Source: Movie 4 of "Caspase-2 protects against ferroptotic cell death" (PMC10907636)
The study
The authors remove caspase-2 from human cancer cell lines by siRNA or CRISPR/Cas9 and test whether this changes how the cells respond to drugs that induce ferroptosis, a non-apoptotic cell death involving iron and lipid peroxides.

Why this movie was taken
It is part of the live imaging of knockout and control cells under drug. The cells are H1299 lung cancer cells expressing mutant p53 (R273H), with CASP2 knocked out by CRISPR/Cas9, treated with erastin (2 µM), a ferroptosis inducer. Single panel: bright field (grey) with propidium iodide (red) overlaid; the dye is in the medium and was used as the indicator of cell death. A companion movie shows Cas9 control cells treated the same way. 20x magnification, scale bar 50 µm. The printed clock runs from about 0 h 23 min to 17 h 23 min over 52 frames, about 20 min per frame (the legend says 10 min). The time of erastin addition relative to the clock is not stated.

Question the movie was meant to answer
Do these cells change shape or take up propidium iodide during erastin treatment and, if so, when, how and in how many cells?

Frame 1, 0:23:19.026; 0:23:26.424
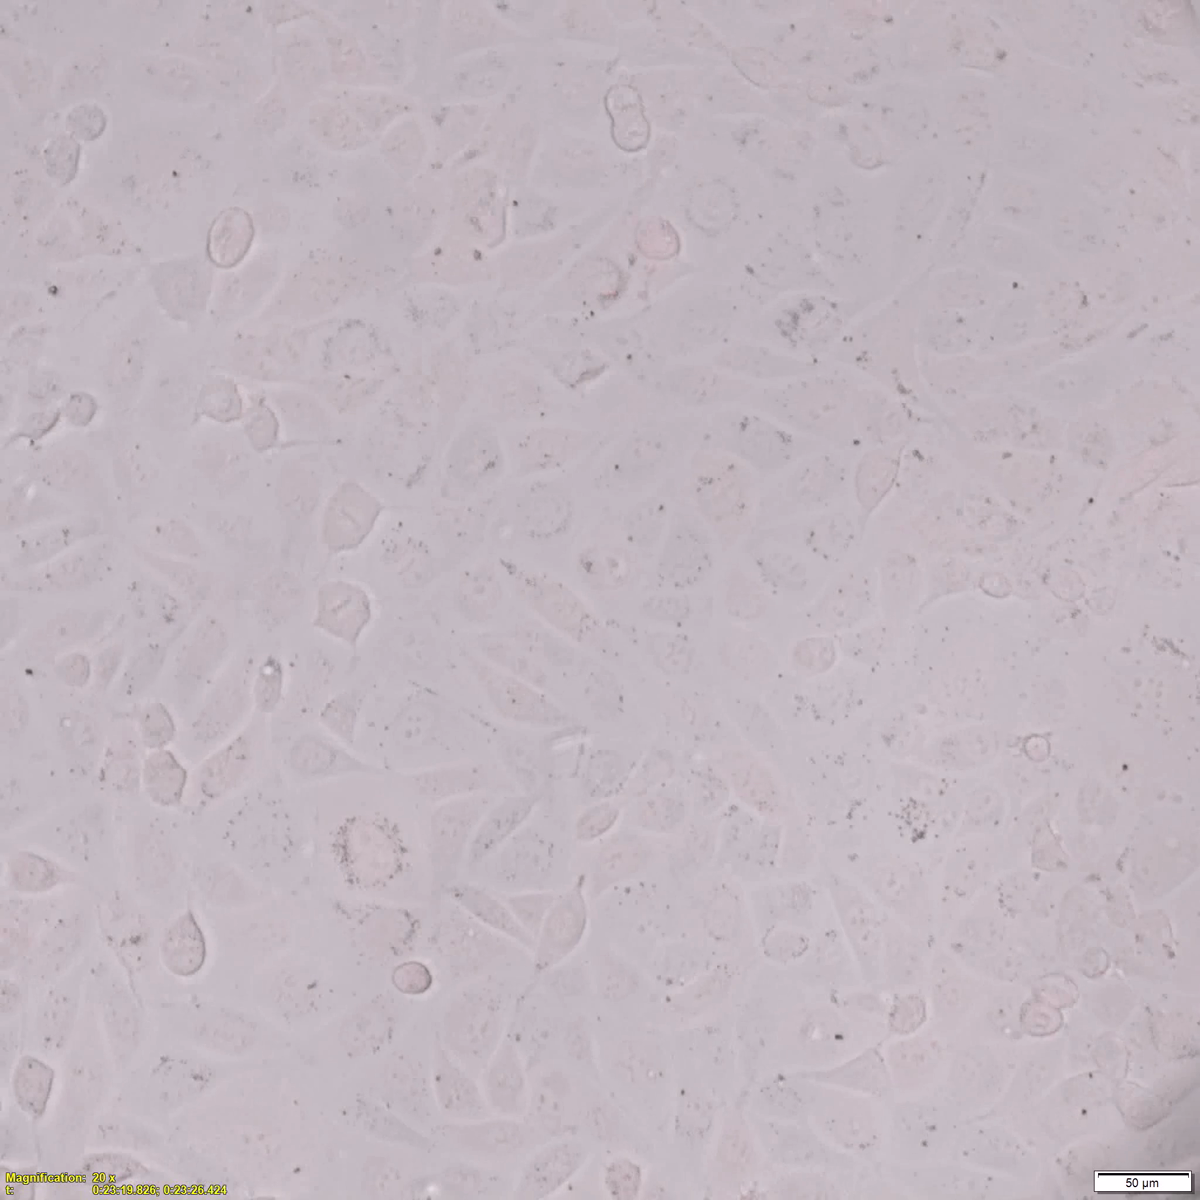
These H1299 lung cancer cells form a nearly confluent sheet, and most still look intact: they are spread flat, with thin edges touching their neighbours and dark granules clustered around many nuclei, probably lysosomes or lipid droplets. Some are probably cycling. A figure-eight pair near the top looks like a cell finishing cytokinesis, and two compact cells left of centre each carry a central bar that could be a metaphase plate.

Such cells normally import cystine through the xCT antiporter to make glutathione, which GPX4 uses to detoxify lipid peroxides. Erastin blocks xCT. From other work, glutathione then falls, iron-driven peroxidation spreads through membranes, and the plasma membrane fails. Mutant p53 can itself lower xCT expression, which may leave little reserve. The experiment asks how these cells fare without caspase-2, though only the Cas9 control movie can show what its loss changes.

Propidium iodide reports the end point, because it enters through a ruptured membrane and brightens on nucleic acids. No nucleus is strongly stained now. A few rounded cells carry a faint tint, too weak to call death, and rounding alone could be mitosis or loose attachment. Widespread membrane failure has not begun, but early glutathione loss would be invisible here.

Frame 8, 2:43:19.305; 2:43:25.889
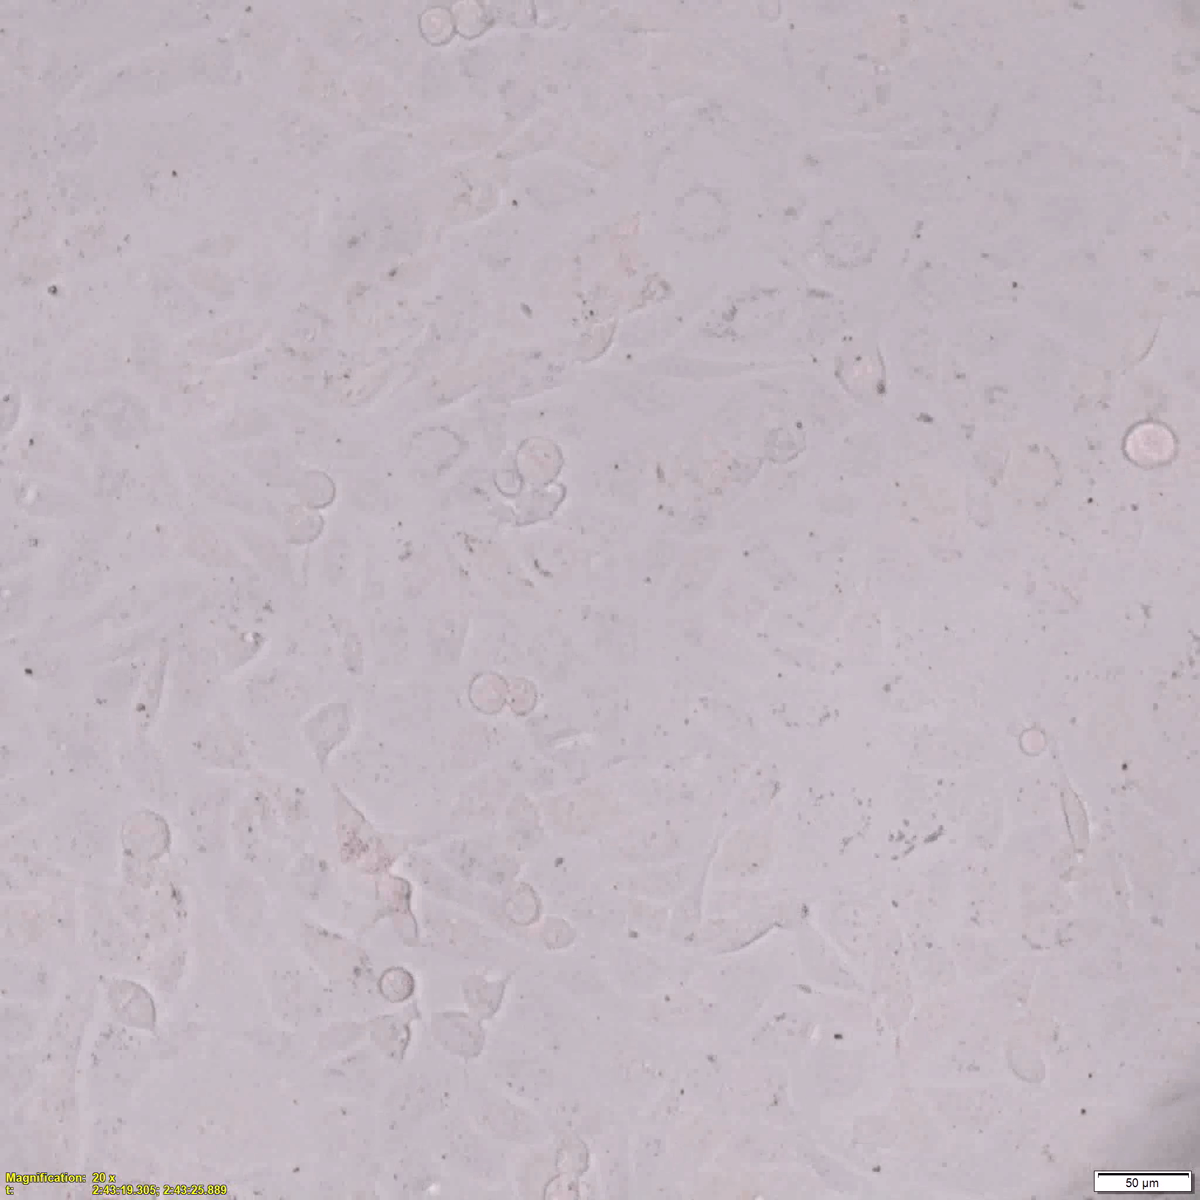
Most caspase-2 knockout cells still keep their membranes sealed and carry on dividing, so 2 µM erastin, if already present, has not yet stopped the cycle or caused widespread death. Both compact cells left of centre became pairs within about 20 min and their daughters then flattened, which supports reading their central bars as metaphase plates. Near the centre, an oval cell rounded up and has now split into two touching round cells. A large cell near the right edge has been a full sphere for about 80 min and carried a central bar early on, so it is perhaps in a long mitosis.

The clearest candidate for damage is the big flat cell ringed by granules at lower left. Over the last hour it pulled inward and became a narrow, irregular body with two lobes, its granules bunched and a faint tint. Cytoskeletal contraction, early injury or an untidy division could explain this, and the tint is diffuse and may partly reflect thickness. No nucleus shows strong propidium iodide staining. Glutathione may be falling, but this movie cannot show it.

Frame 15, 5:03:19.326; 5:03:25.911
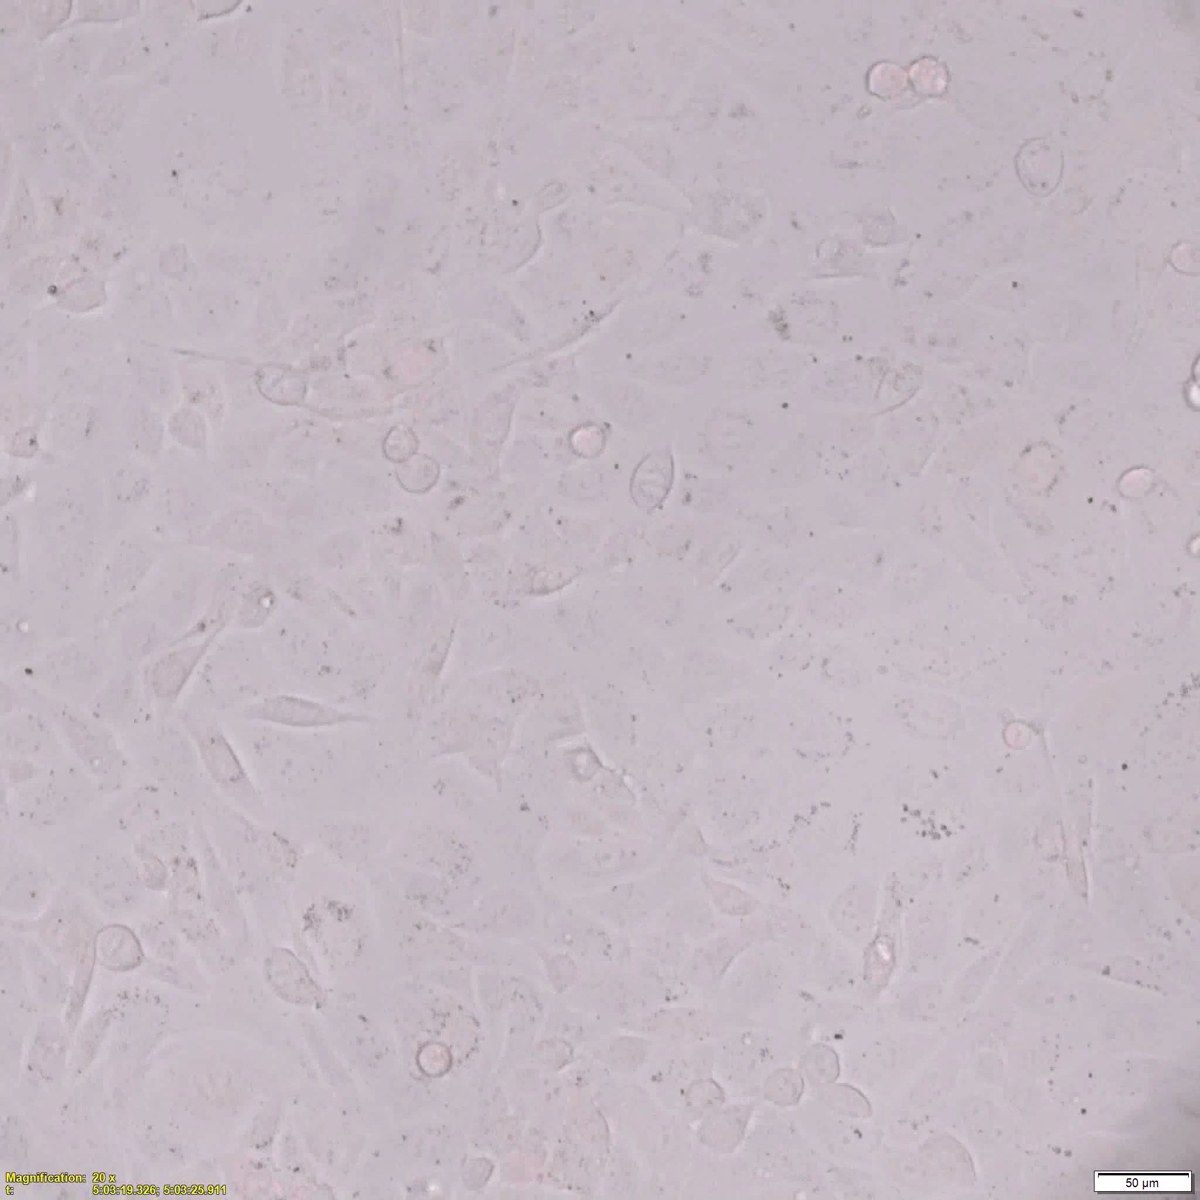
The caspase-2 knockout cells keep cycling and, with few exceptions, keep intact membranes, so erastin has still not caused widespread death here. At upper right, one large rounded cell split into a touching pair within the last 20 min, as did a round cell left of centre. A central oval cell with parallel internal bars is probably in anaphase, and a rounded cell at lower left may be in metaphase.

The contracted, granule-rich cell I flagged earlier flattened again within about 20 min, so it was not failing. Two flat cells then lay in its place, one holding most of the granules; it may have divided untidily, or respread beside a neighbour.

Two other cells remain ambiguous. A round cell at lower left stayed round for about an hour, then briefly became an irregular cluster with bright blebs and shrank to small bodies; this could be fragmentation or a blebbing division. The long-rounded cell near the right edge split into two unequal bodies within about 20 min, turned rough and refractile, and slid to the edge of view, where a bright pair still sits. That could be an uneven late division or breakup of a loosely attached cell. Neither shows strong propidium iodide staining. Small rounded cells elsewhere hold only a faint tint.

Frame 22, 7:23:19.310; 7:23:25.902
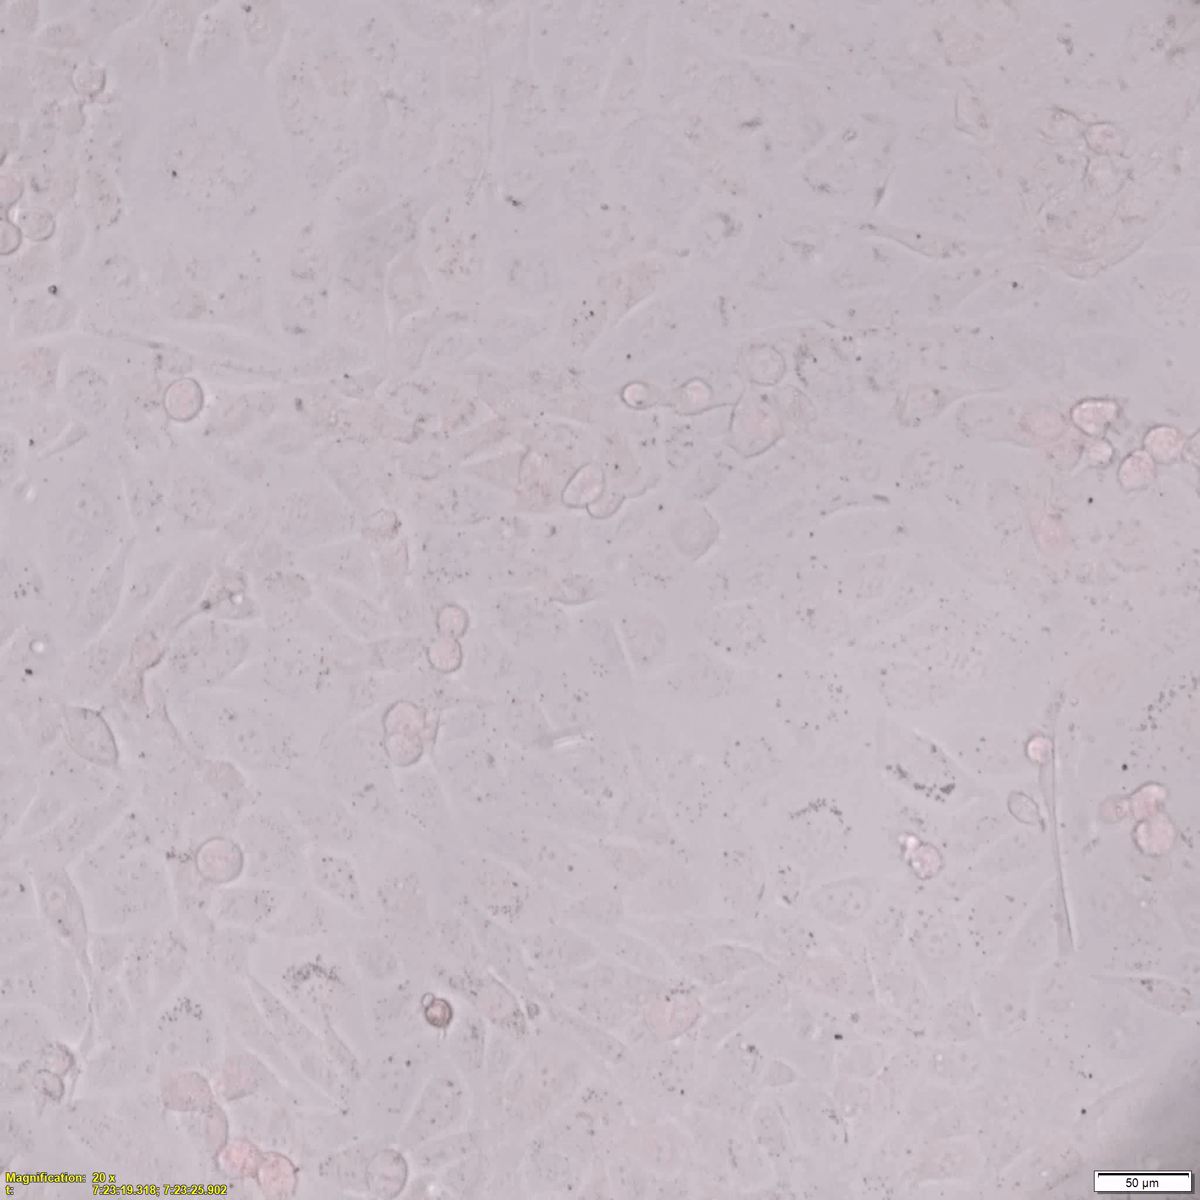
The caspase-2 knockout cells are still dividing, and the sheet has not failed, so any glutathione loss caused by erastin has not yet become widespread membrane rupture. The lower-left cell I called metaphase had split within about 20 min and its daughters flattened, supporting that reading. Left of centre, two more cells rounded up and became touching pairs, while a neighbour has newly rounded, probably entering mitosis.

Two large cells behaved less tidily. A very broad, flat cell at lower left contracted over about an hour, then gave way to several tinted bodies. Near the right edge, a big round cell was replaced by a cluster of about three. Multipolar division of polyploid cells is possible, as is breakup. In other systems caspase-2 restrains polyploid cells, but it does so by stabilising p53 (PMC5287111), which is mutant here, so a link is speculation.

The best death candidate is a small round cell at lower left that shrank, darkened and kept a bleb for over an hour. It has been rounded since the first frame, so its trouble may predate any effect of erastin. Another cell, right of centre, has just begun blebbing. Tint remains faint and diffuse, without bright nuclear propidium iodide.

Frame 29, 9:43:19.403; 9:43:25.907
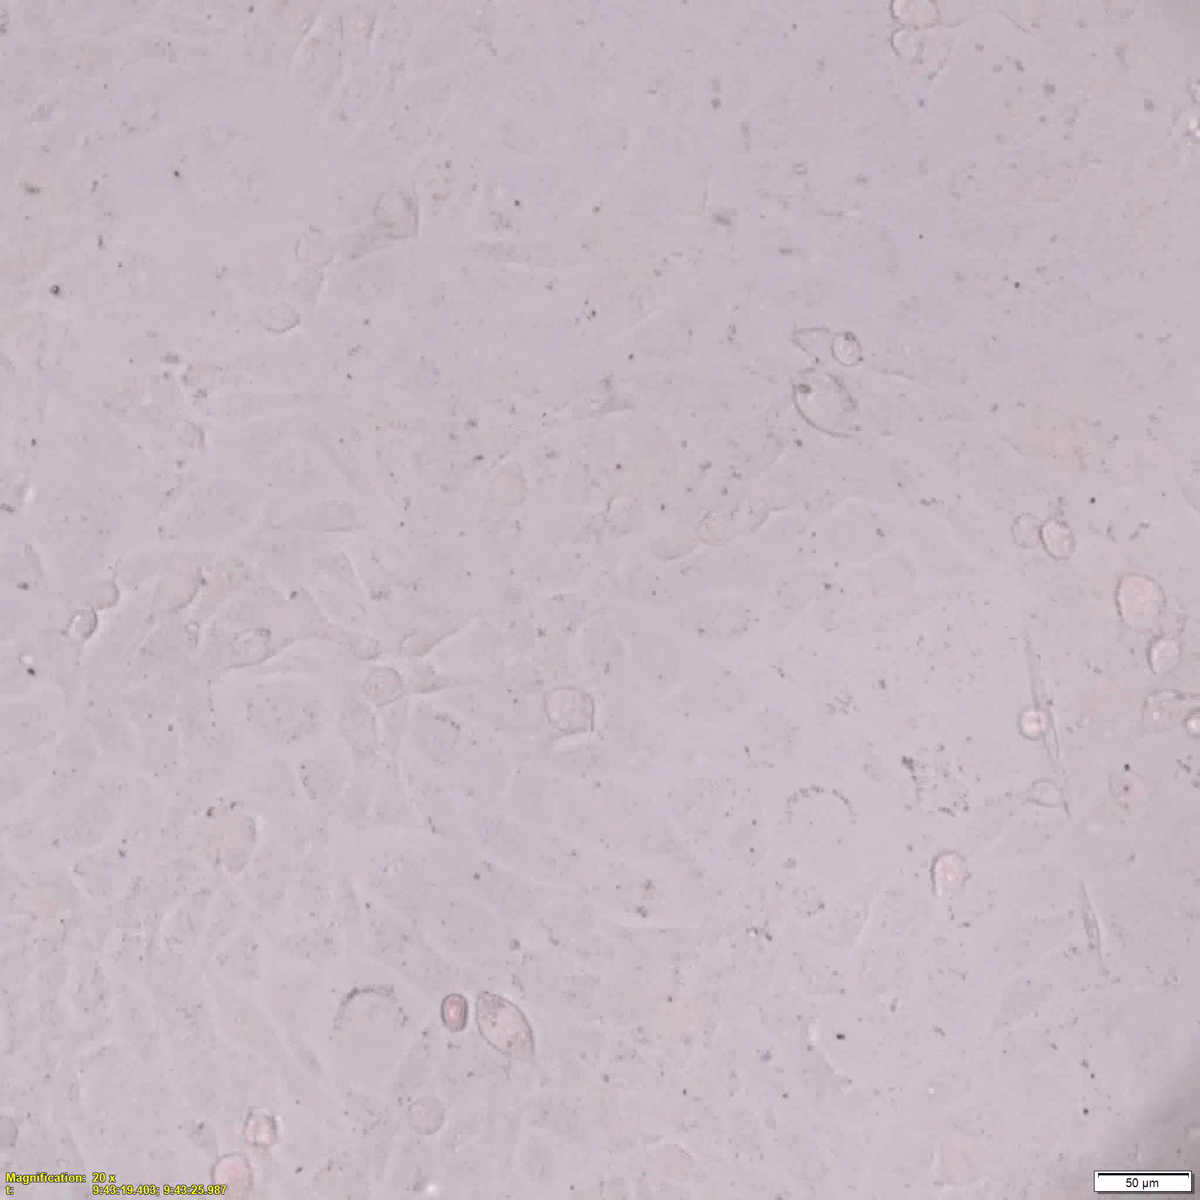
Most caspase-2 knockout cells still keep intact membranes and complete mitosis, so erastin has not caused widespread rupture by this point. The round cell at left, beside the small granule cluster, showed a central bar like a metaphase plate and split within about 20 min. Its daughters then roughened, blebbed and drew together before flattening into a faint two-lobed body. Vigorous blebbing during re-spreading would explain this, though failed separation is possible. The touching pairs nearby have also flattened. So have the tinted bodies left by the broad lower-left cell and the cluster near the right edge, within roughly one to two hours, which favours untidy division over breakup.

The small, dark cell at lower left now has the best case for death. It lost its bleb, stayed shrunken for over two hours and became more strongly tinted in its interior, which suggests its membrane is admitting propidium iodide, although condensation also darkens it. Shrinkage is not the swelling often described in ferroptosis, so the route is unclear. Its neighbour has contracted into a tinted, granular spindle, either newly injured or, as an earlier cell did, contracting reversibly. The blebbing cell right of centre has stayed round without bright nuclear staining.

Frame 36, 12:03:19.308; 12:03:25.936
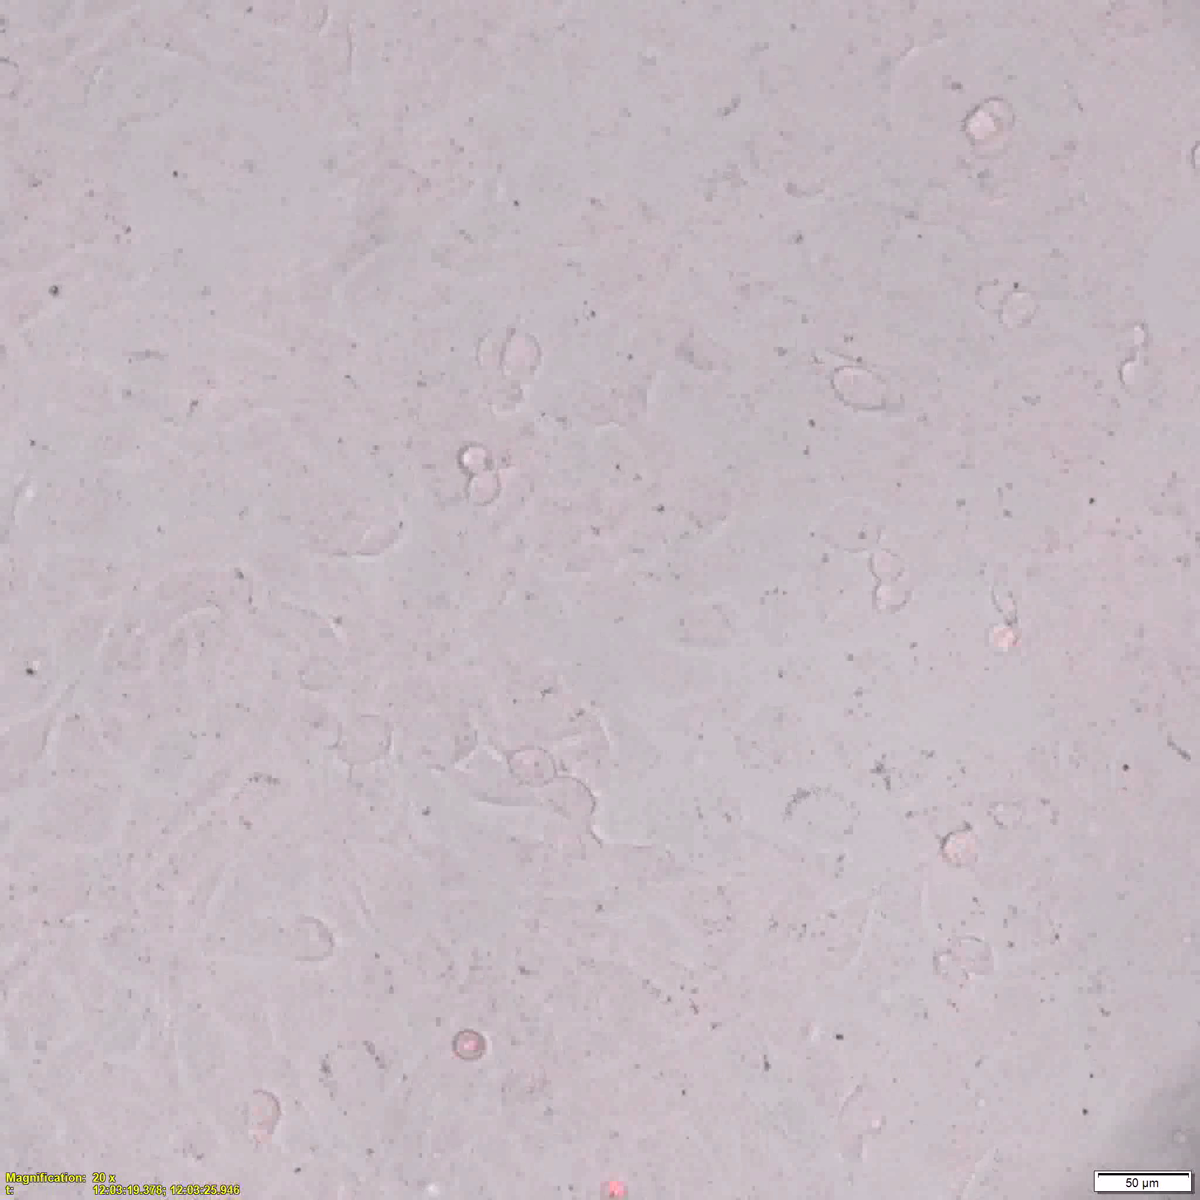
The caspase-2 knockout sheet still holds, but propidium iodide now gives a clearer sign of isolated cell death. The small, shrunken cell at lower left has become a compact sphere with a tinted centre that has persisted throughout, consistent with dye on condensed nucleic acid behind a leaky membrane. On the right, a small round cell that sat beside a thin spindle shows a similar but weaker tint. A stronger, irregular patch of signal has also just appeared at the bottom edge; it may be a newly ruptured cell or a dead fragment drifting in.

The shrunken cell's spindle-shaped neighbour rounded up, broke into faint lobes within about 40 min, then flattened into the sheet. That favours reversible contraction or division over the injury I considered. Left of centre, a rounded cell elongated and split into a touching pair, so mitosis continues. The rounded cluster near the right edge is gone, through respreading or detachment.

Near the centre, two cells have drawn in over the last hour, exposing bright edges and thin attachments. This could be early injury or pre-mitotic rounding. Three leaky candidates among so many cells do not amount to a wave of ferroptosis.

